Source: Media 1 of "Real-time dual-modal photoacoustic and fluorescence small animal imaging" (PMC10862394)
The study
The authors build a system that takes photoacoustic cross-sections (half-ring ultrasound array) and whole-body fluorescence images simultaneously, and test it in live, isoflurane-anaesthetised nude Balb/c mice held vertically in warm water.

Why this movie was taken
It is the fast dye perfusion experiment. Indocyanine green (ICG, 125 µg) is injected through a tail vein. After a title card, left: photoacoustic cross-section at kidney level (790 nm pulses, 10 Hz); grey is body structure, red-yellow pseudo-colour is ICG signal, i.e. change from the pre-injection image, low-pass filtered at 1 Hz. This overlay is shown only for the kidneys and nearby major blood vessels; changes elsewhere are hidden. Right: whole-body fluorescence (785 nm excitation, 70 ms exposure), displayed in green; the white line marks the level of the cross-section. Time after the start of injection is printed, up to 12.0 s. Scale bars 2 mm. Which body surface faces the camera is not stated.

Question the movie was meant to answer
Where and when does dye signal appear after injection, and how do the two imaging methods compare?

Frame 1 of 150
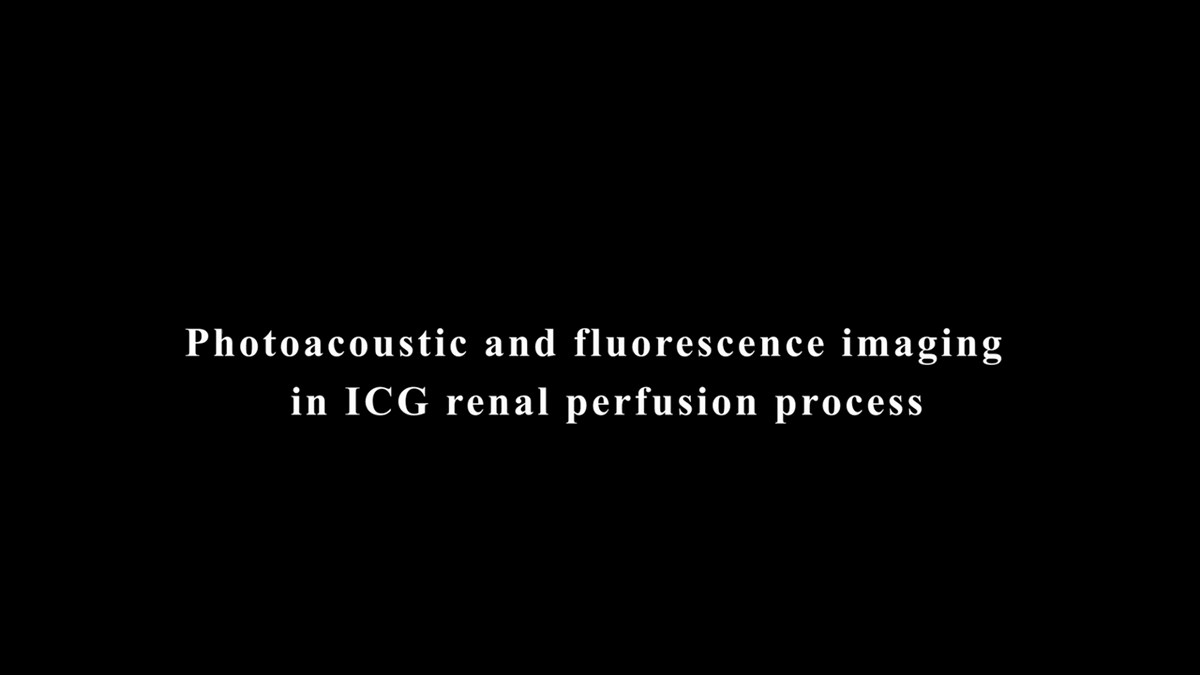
The system is the circulation of an anaesthetised mouse, challenged with a bolus of dye. ICG is known to bind plasma proteins, mainly albumin and lipoproteins, within moments of entering blood, so over a few seconds it should act chiefly as a tracer of flowing plasma. From the tail vein, blood drains into the caudal vena cava, passes the level of the kidneys, then crosses the right heart, lungs and left heart before the aorta and renal arteries deliver it to the kidneys. The dye could therefore cross the imaged plane twice, first in the great vein and then in arterial blood. The kidneys take a large share of cardiac output, mostly into the cortex, so they should fill quickly. Bound ICG is hardly filtered at the glomerulus; hepatocytes normally clear it into bile, so renal signal here would report perfusion rather than urine formation.

The experiment asks when and where dye arrives. Photoacoustics detects the added light absorption in deep vessels and kidneys, while fluorescence follows emission across the body, blurred by scattering and weighted toward superficial tissue.

This frame is only the title card, naming ICG renal perfusion; no animal is shown, so neither the baseline state nor dye arrival can be judged yet.

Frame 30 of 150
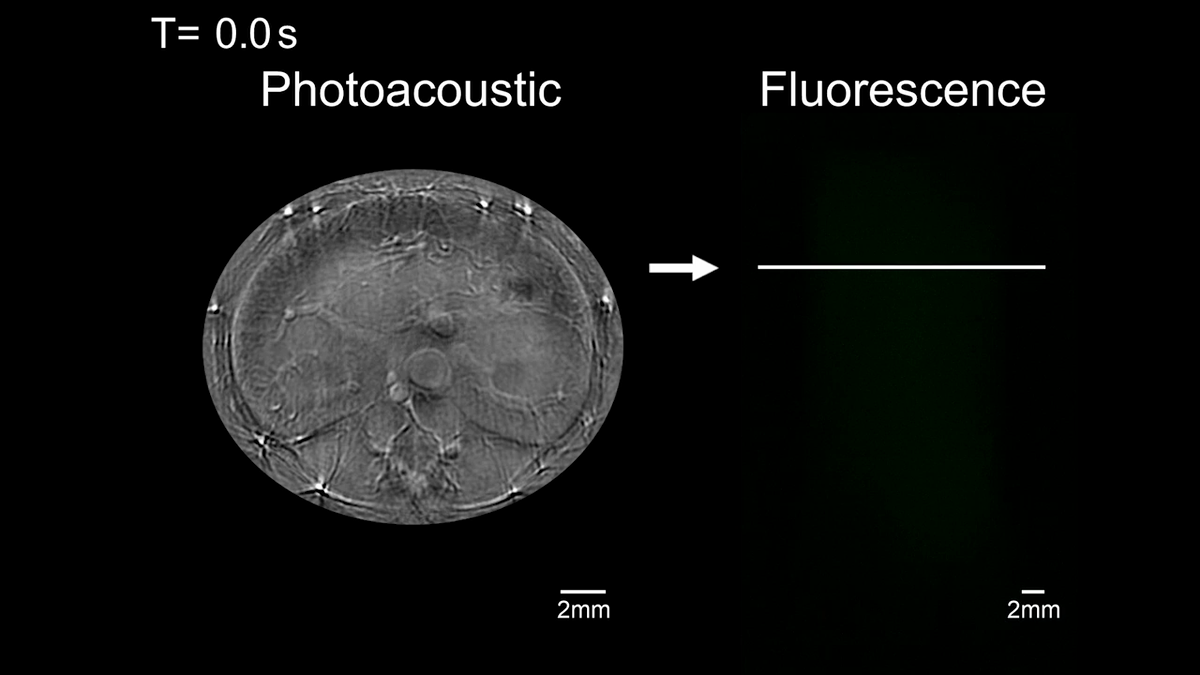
At the start of injection, blood with no detectable dye is perfusing the kidneys, giving the baseline for the bolus. The grey anatomy comes from native absorbers, chiefly haemoglobin. At 790 nm, oxygenated and deoxygenated haemoglobin absorb almost equally, so arteries and veins both show and cannot be told apart by oxygenation here.

The spine and back muscles mark the dorsal side, with the kidneys probably in the flanks beside them. A smaller bright vessel lies against the spine, where branches run around the vertebra, so it is probably the aorta. The round, ring-edged profile about 2 mm wide beside it is probably the caudal vena cava. Bright spots in the body wall are superficial vessels.

No ICG overlay appears in the kidneys or great vessels, and the body gives only a faint, diffuse fluorescence, probably autofluorescence or leaked excitation light. Dye has therefore not measurably reached this plane. If the vessel identities are right, the vena cava should label before the aorta and kidneys.

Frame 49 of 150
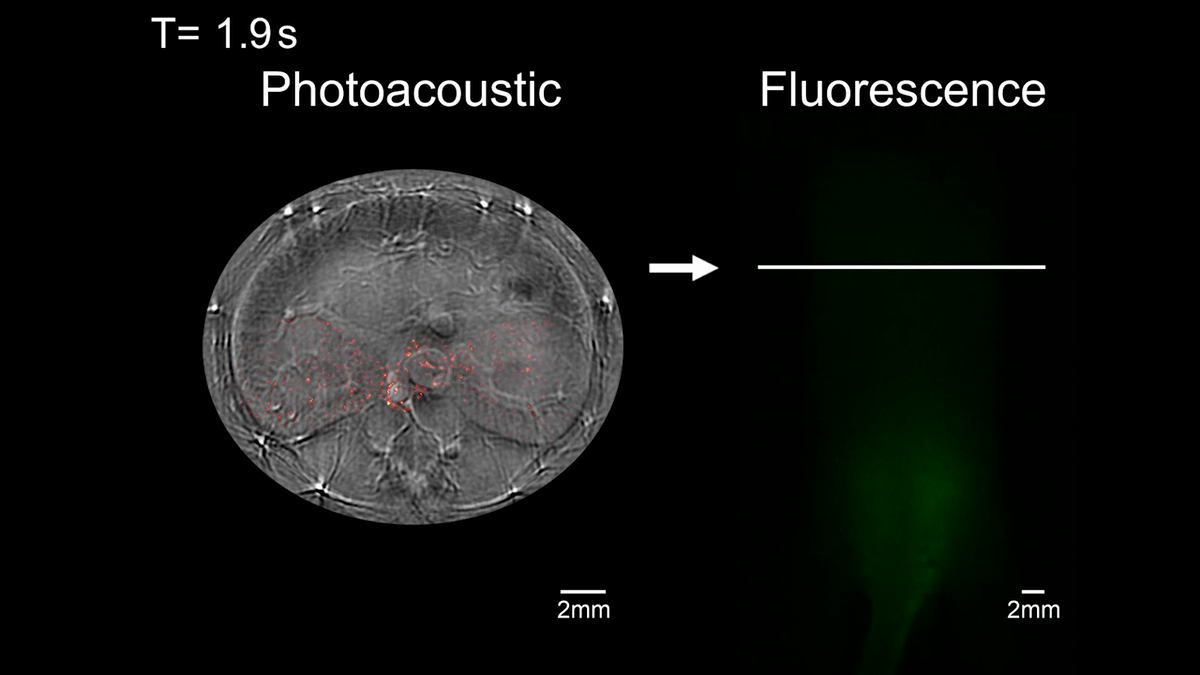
The tail vein is now delivering the bolus into the veins of the pelvis and rump, on the return route toward the caudal vena cava. Fluorescence stays at baseline through 1.3 s, then a faint streak appears at the tail base by 1.5 s. By 1.9 s it has become a broad, brighter glow with a stronger side. The initial delay probably reflects travel through the injection line and tail vein. Tail veins are known to drain into the iliac and caval system, so the broad glow probably combines scattered light from these veins with dye in nearby vessels.

The fluorescent front lies roughly a centimetre short of the kidney plane. The sparse photoacoustic specks across both kidneys and vessel borders began by 0.3 s, before any dye glow, so they are probably noise, pulsation or breathing motion rather than perfusion. A few specks now lie inside the putative vena cava; a leading trace of dye there is possible but not established.

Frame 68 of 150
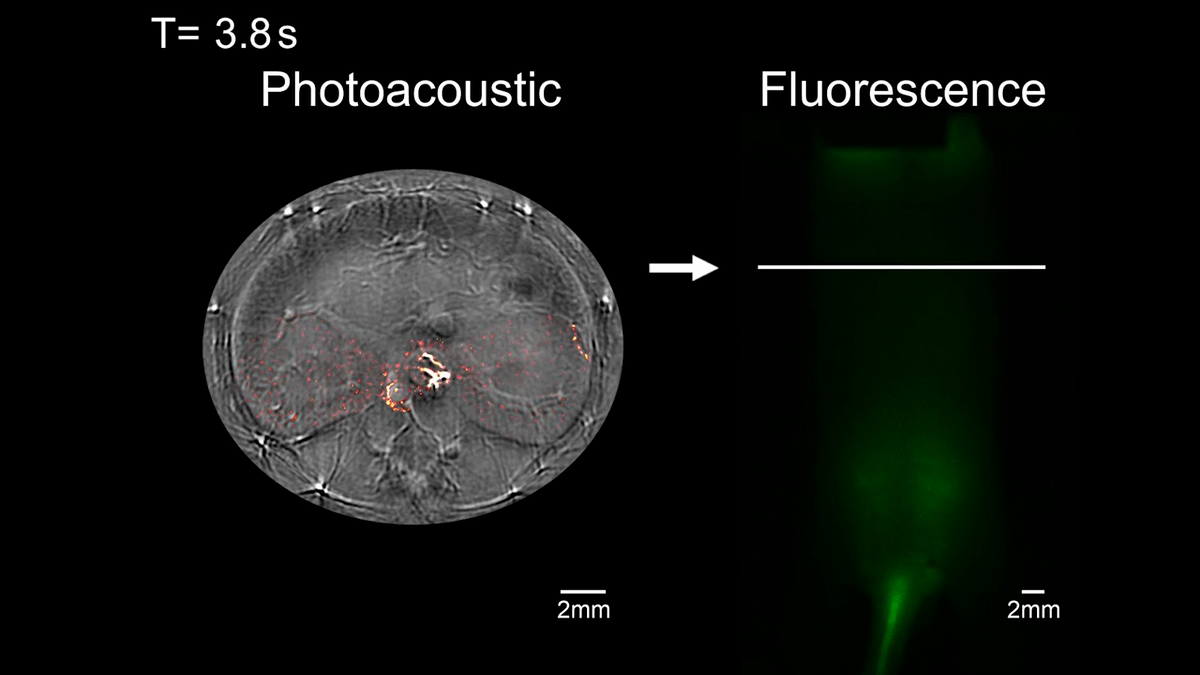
The bolus has climbed the caudal vena cava through the kidney plane and is probably now entering the heart and lungs. ICG signal starts inside the larger round vessel at about 2.5 s, is intense by 2.9 s, and spreads by 3.8 s while the renal tissue shows no clear filling. This early labelling supports calling it the vena cava. The patchy lumen may reflect dyed pelvic blood streaming beside undyed blood, though image reconstruction could also break it up.

Fluorescence follows the same ascent faintly. From about 2.1 s a dim, broad band, strongest slightly to one side of the midline, extends from the pelvis to the kidney plane and hardly beyond it, probably the deep vena cava seen through scattering tissue. The cranial end of the view brightens by 3.4 s, after the vena cava has filled. The pelvic glow becomes two-sided, peaks near 2.4–2.9 s and then weakens. From 3.2 s a bright streak advances up the tail toward the body, suggesting venous inflow of more dye, perhaps along a second vein.

The crescent on the putative aorta and the patch on one kidney's outer edge follow borders, so pulsation or noise is as likely as arterial dye.

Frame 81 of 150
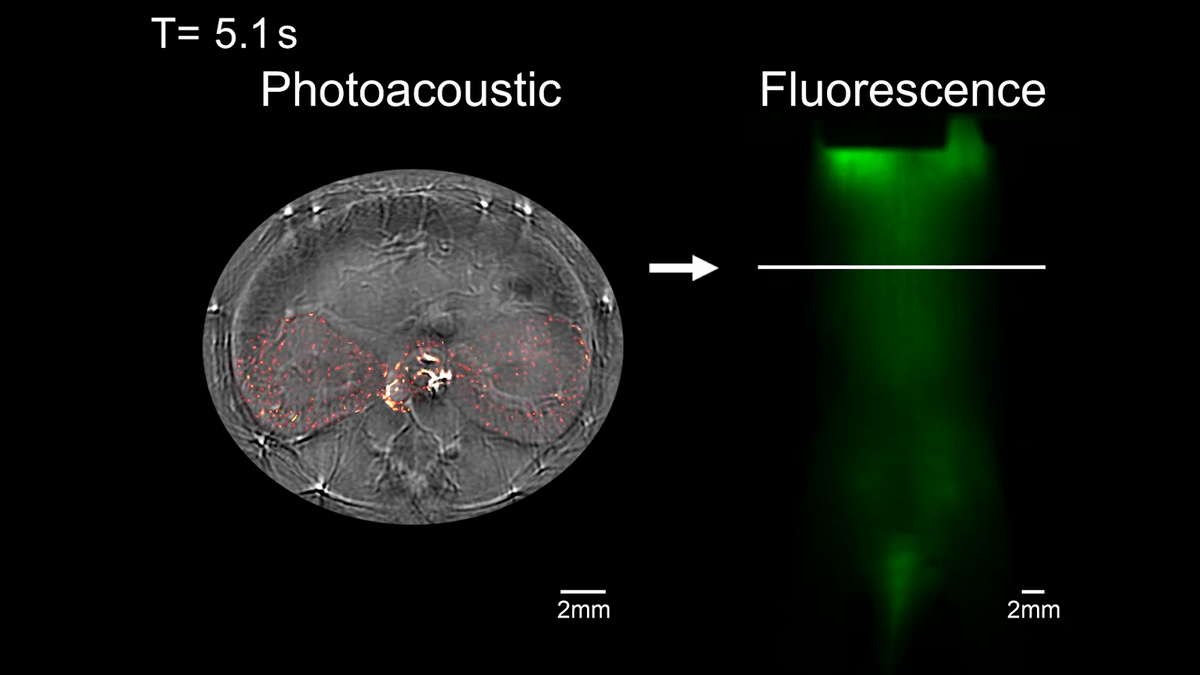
The bolus has probably passed through the heart and lungs and is now returning in arterial blood to the trunk. The cranial fluorescence becomes strong and two-sided, and its lobes reach further caudally in pulses roughly 0.4 s apart. That rhythm fits breathing moving dye-filled lungs, which supports a thoracic source; an undersampled heartbeat is less likely, because the lobes change extent as well as brightness. The display dims the whole body during the brightest pulses, at 4.3, 4.8 and 5.1 s, so those drops are not loss of dye.

From 4.7 s the trunk brightens along its midline from the cranial end toward the tail, past the kidney plane by 5.1 s. This reversed direction fits aortic outflow and its branches to muscle and skin. In step, the putative aorta gains ICG signal, mainly around its edge, from about 4.8 s. This is roughly 2.3 s after the vena cava, which supports both identities; lung transit alone takes about 0.75 s in other anaesthetised mice (PMC7921594), so vessels, heart chambers and dispersion must account for the rest.

Specks multiply in both kidneys, mainly toward the outer rim, but largely where faint specks already lay before arterial dye arrived, so cortical perfusion is not yet established. The vena cava remains intensely labelled, while the tail streak fades relative to the hips as the injected dye clears toward the body.

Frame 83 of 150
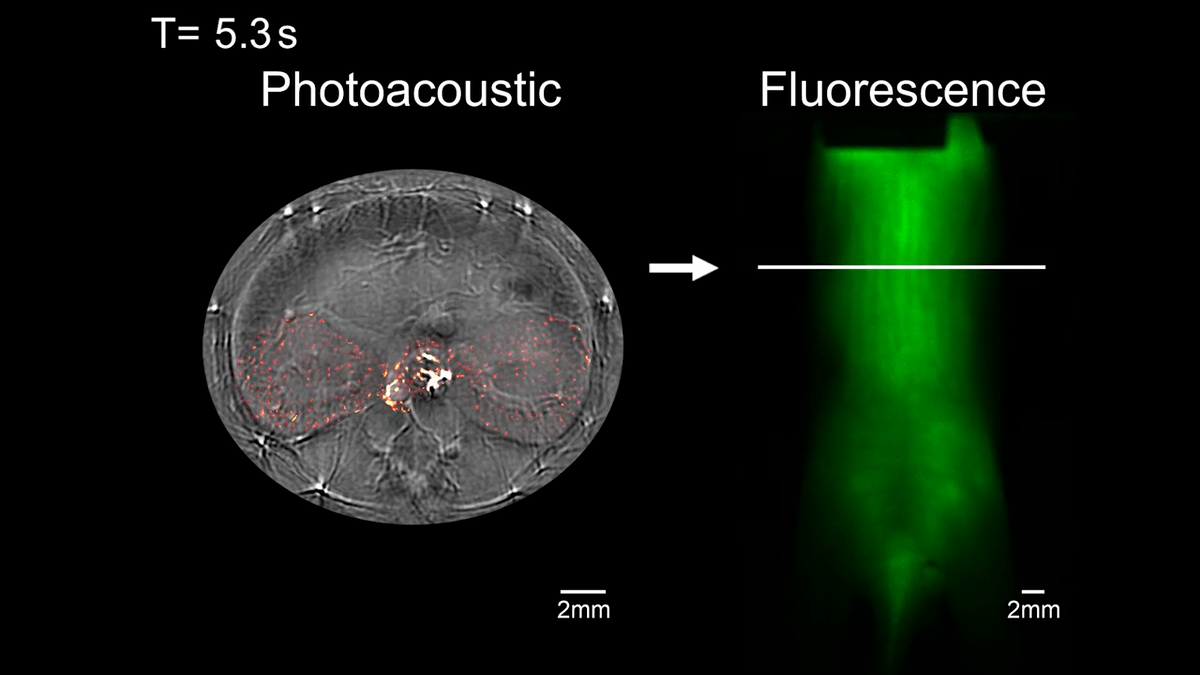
The left heart is now sending the dye-rich arterial wave through the whole trunk, reaching the muscle and probably the skin of the back and hindquarters. ICG signal begins to spread from the aorta's edge into its lumen, as expected if the arterial dye concentration is climbing. Over the same 0.2 s, probably one or two heartbeats at typical anaesthetised mouse rates, midline fluorescence at the kidney level roughly doubles relative to the cranial glow, and the flanks, hips and rump rise too. Part of the jump in overall brightness is the display recovering from its dimmed frame at 5.1 s. The cranial two-sided glow no longer dominates, which fits dye moving from the lungs into the systemic arteries.

Fine parallel streaks along the midline are too sharp to be the deep aorta itself; they are probably shallower vessels or muscle beside the spine, which would mean the back faces the camera.

The kidneys change little. The 1 Hz filter smooths the photoacoustic response, so this does not prove that renal filling lags behind muscle. The vena cava remains patchily intense, so dye is still returning from the hindquarters or tail.

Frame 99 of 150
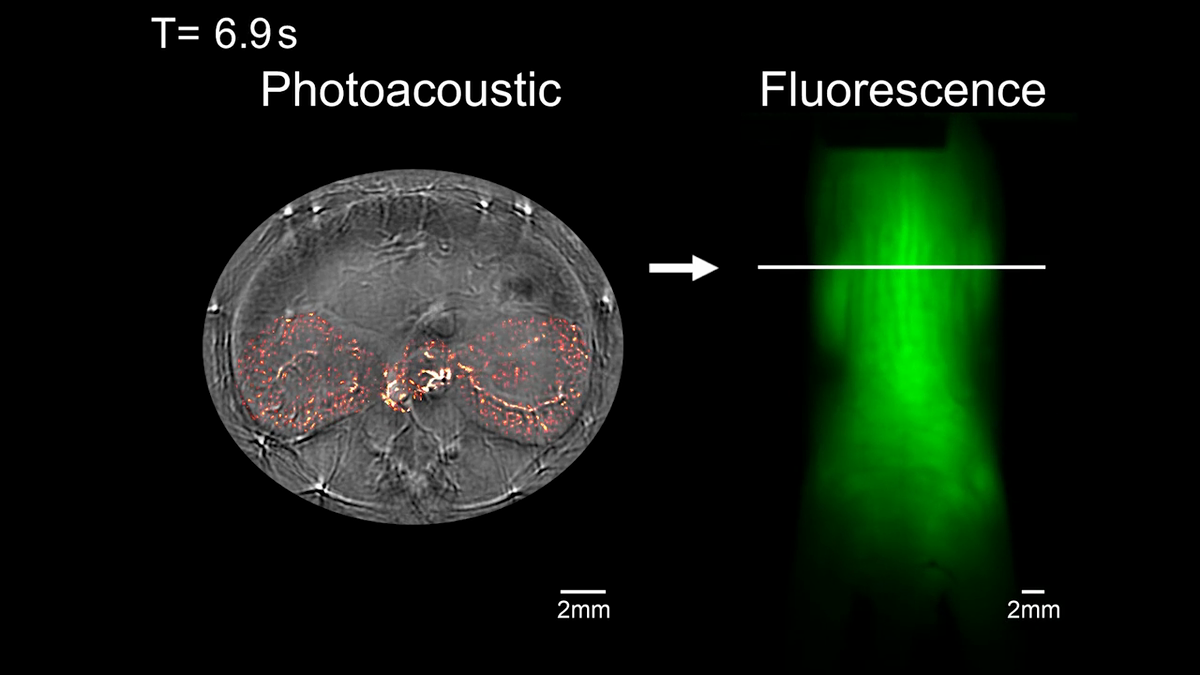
The arterial wave is now filling the kidneys. From about 5.7 s, ICG signal builds along a curved band inside one kidney, running from its medial side toward the vena cava and parallel to the outer rim. By 6.4 s it is strong, and the other kidney shows a weaker inner arc. These bands follow structures already present in the native haemoglobin contrast, so they are probably large renal branches, perhaps arcuate vessels at the cortex–medulla border. Their sustained rise, about 0.6 s after the aorta, argues against motion. Specks then thicken in the outer zone by 6.9 s, another 0.7–1 s behind the band, which fits blood passing from these branches into the cortical microcirculation.

The trunk brightens down to the hips, while the cranial glow fades and the tail streak disappears, so most of the bolus has left the injection vein and chest. The vena cava now weakens. From about 5.9 s, flank lobes emerge at and just caudal to the imaged plane and roughly double by 6.9 s while the upper midline stays level. This timing matches the renal filling seen in cross-section, so they are probably kidneys, though spleen could contribute on one side.

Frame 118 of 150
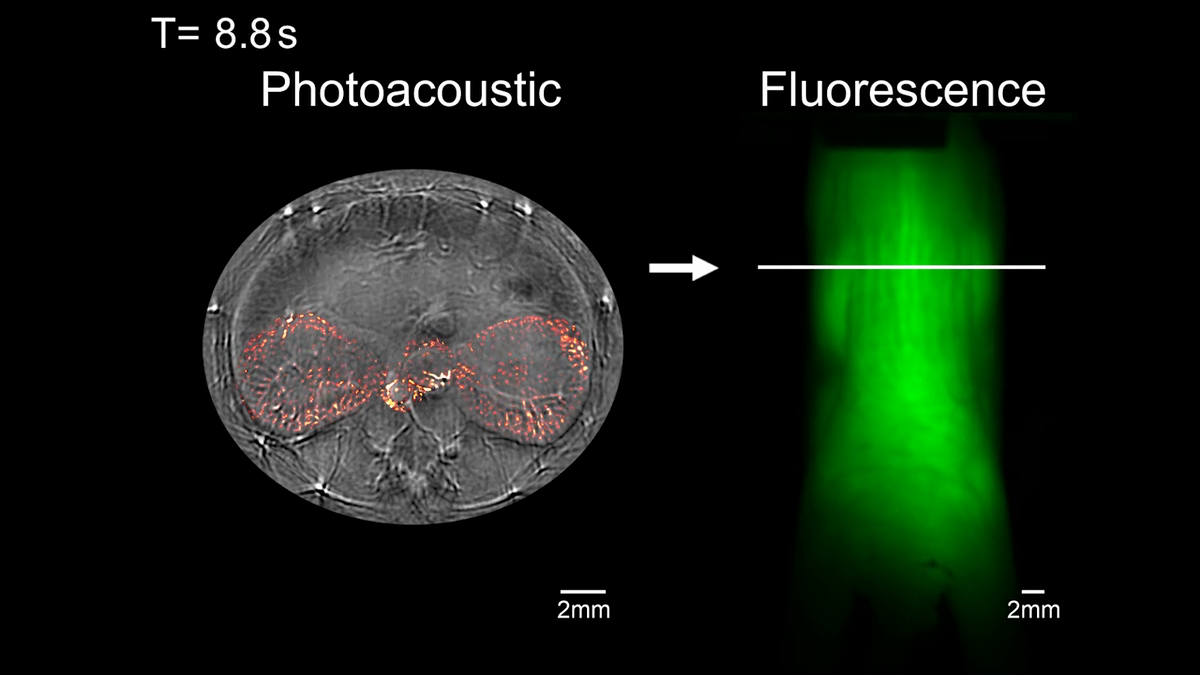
The kidneys are passing the bolus from their large branches into the cortex. The inner arc, strong at 6.9 s, loses most of its ICG signal by about 8 s, while specks gather in the outer zone of both kidneys, densest along the rim and partly in short radial rows. Cortical signal reaches a plateau at about 7.3–8.5 s and is just starting to ease in one kidney by 8.8 s. This order supports the arc being a feeding arcuate-level vessel, and the rows are probably cortical radial vessels and their capillary beds. The interior stays sparser, with a small central cluster, as expected from the medulla's known lower blood flow, about 5–10% of the renal total (PMC9953191), though the reconstruction may render diffuse capillary dye poorly.

The vena cava keeps fading but retains a bright streak, perhaps from dyed blood now returning from the kidneys and hindquarters. The aorta remains labelled, mostly around its edge by 8.8 s, so arterial dye has probably passed its peak.

The hips and rump still brighten gradually while the upper trunk levels off, so the fast arterial wave is giving way to slower filling of peripheral muscle and skin.

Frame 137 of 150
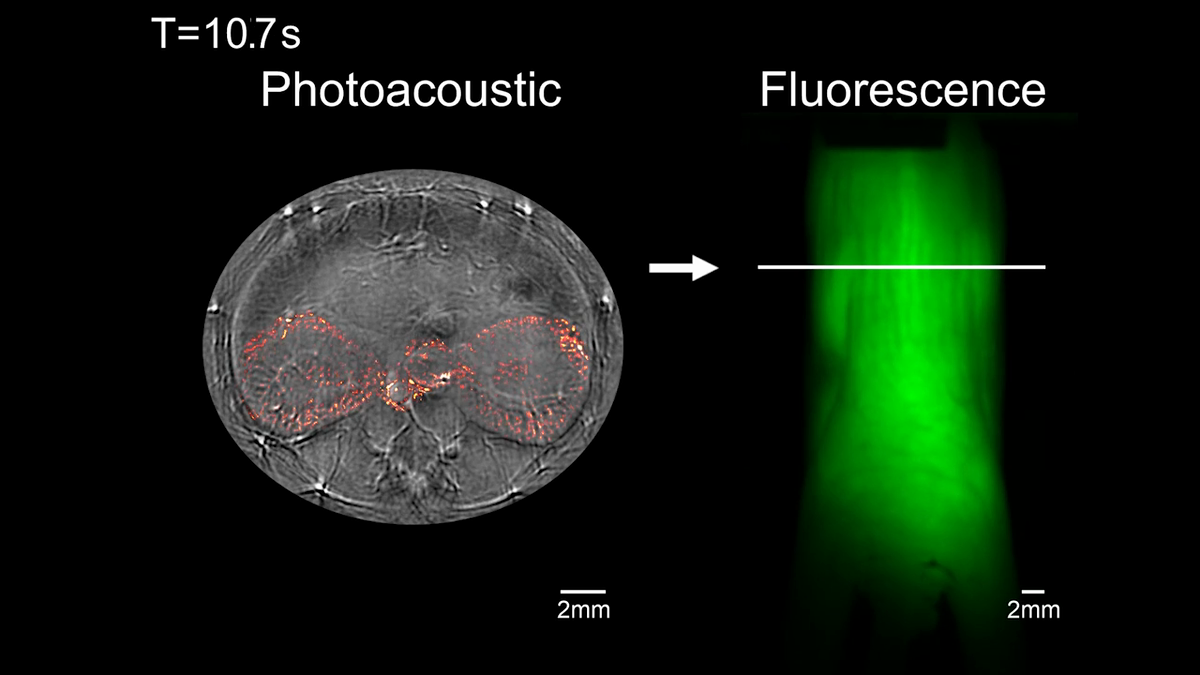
The bolus is dispersing into the circulating blood, and the first pass through the kidneys is ending. The radial rows of ICG specks in both cortices thin out gradually between 8.8 and 10.7 s and the central cluster fades with them, while a patch on one kidney's lateral rim persists. This fits the known rapid transit of blood through the cortex, with recirculating dye left behind. The kidney outlines hold still, so slow drift is an unlikely source of the rim signal.

The aorta's edge signal weakens, and the bright vena cava streak shrinks to a short remnant; neither vessel shows a second peak so far.

Fluorescence instead holds steady over the upper trunk and rises slightly over the hips and rump, as expected if muscle and skin fill and empty slowly. The flank lobes do not visibly fade with the renal signal, so overlying tissue, or spleen on one side, probably contributes to them. Hepatic clearance, which takes minutes, is unlikely to explain the renal decline.

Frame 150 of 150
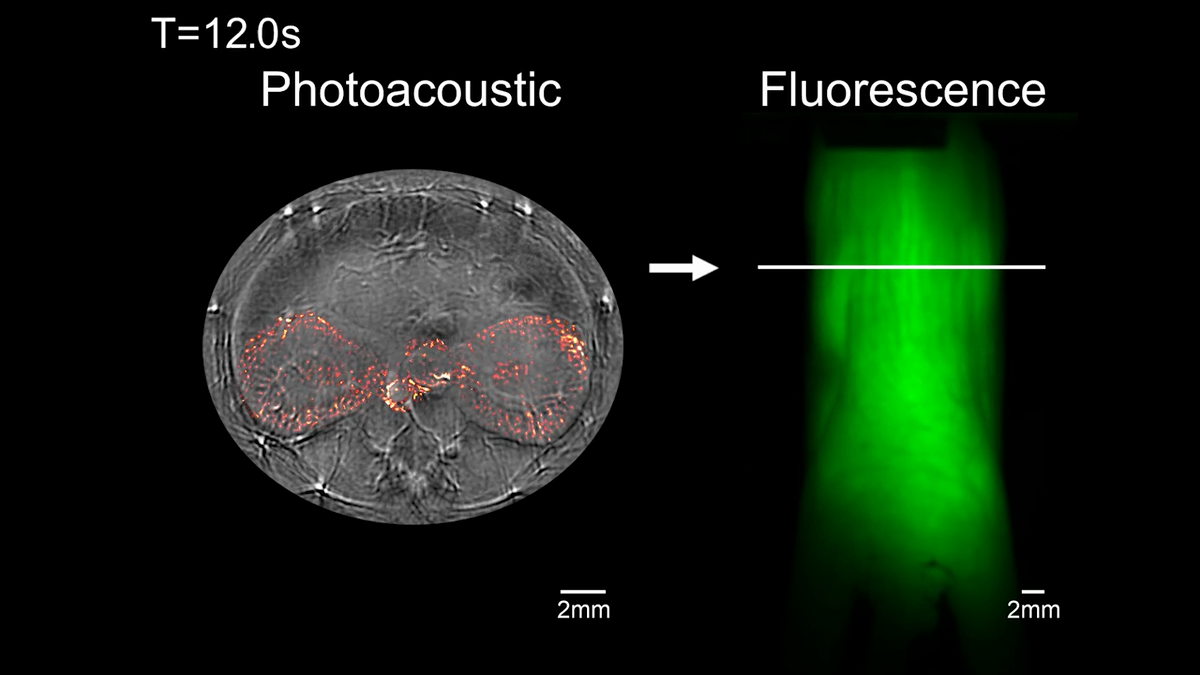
Dye-bearing blood is probably recirculating, now on top of a more evenly mixed background. From about 11 s the aorta's edge regains strong ICG signal, and the streak along the dorsal side of the vena cava lengthens again; both persist to 12.0 s. Edge-bound signal could still include a shift in vessel diameter or position. Because the streak lies between the aorta and the nearer kidney and lengthens with the aortic signal, it could be a renal artery passing behind the vein rather than venous blood.

Both kidneys regain a little signal over the same second, most clearly in the central cluster of one of them, far below the first pass. The rest of the vena cava lumen does not rise, so the change fits a weak second arterial wave better than a general brightening, although fluctuations of this size also occurred before dye arrived. The lateral rim patch persists. Fluorescence holds nearly steady across trunk and rump, where slowly exchanging dye would hide a small arterial rise.

Overall, photoacoustics resolved the order vena cava, aorta, renal branches, then cortex, while fluorescence traced dye across the body but blended deep vessels with superficial tissue. Clearance remains untested within 12 s.

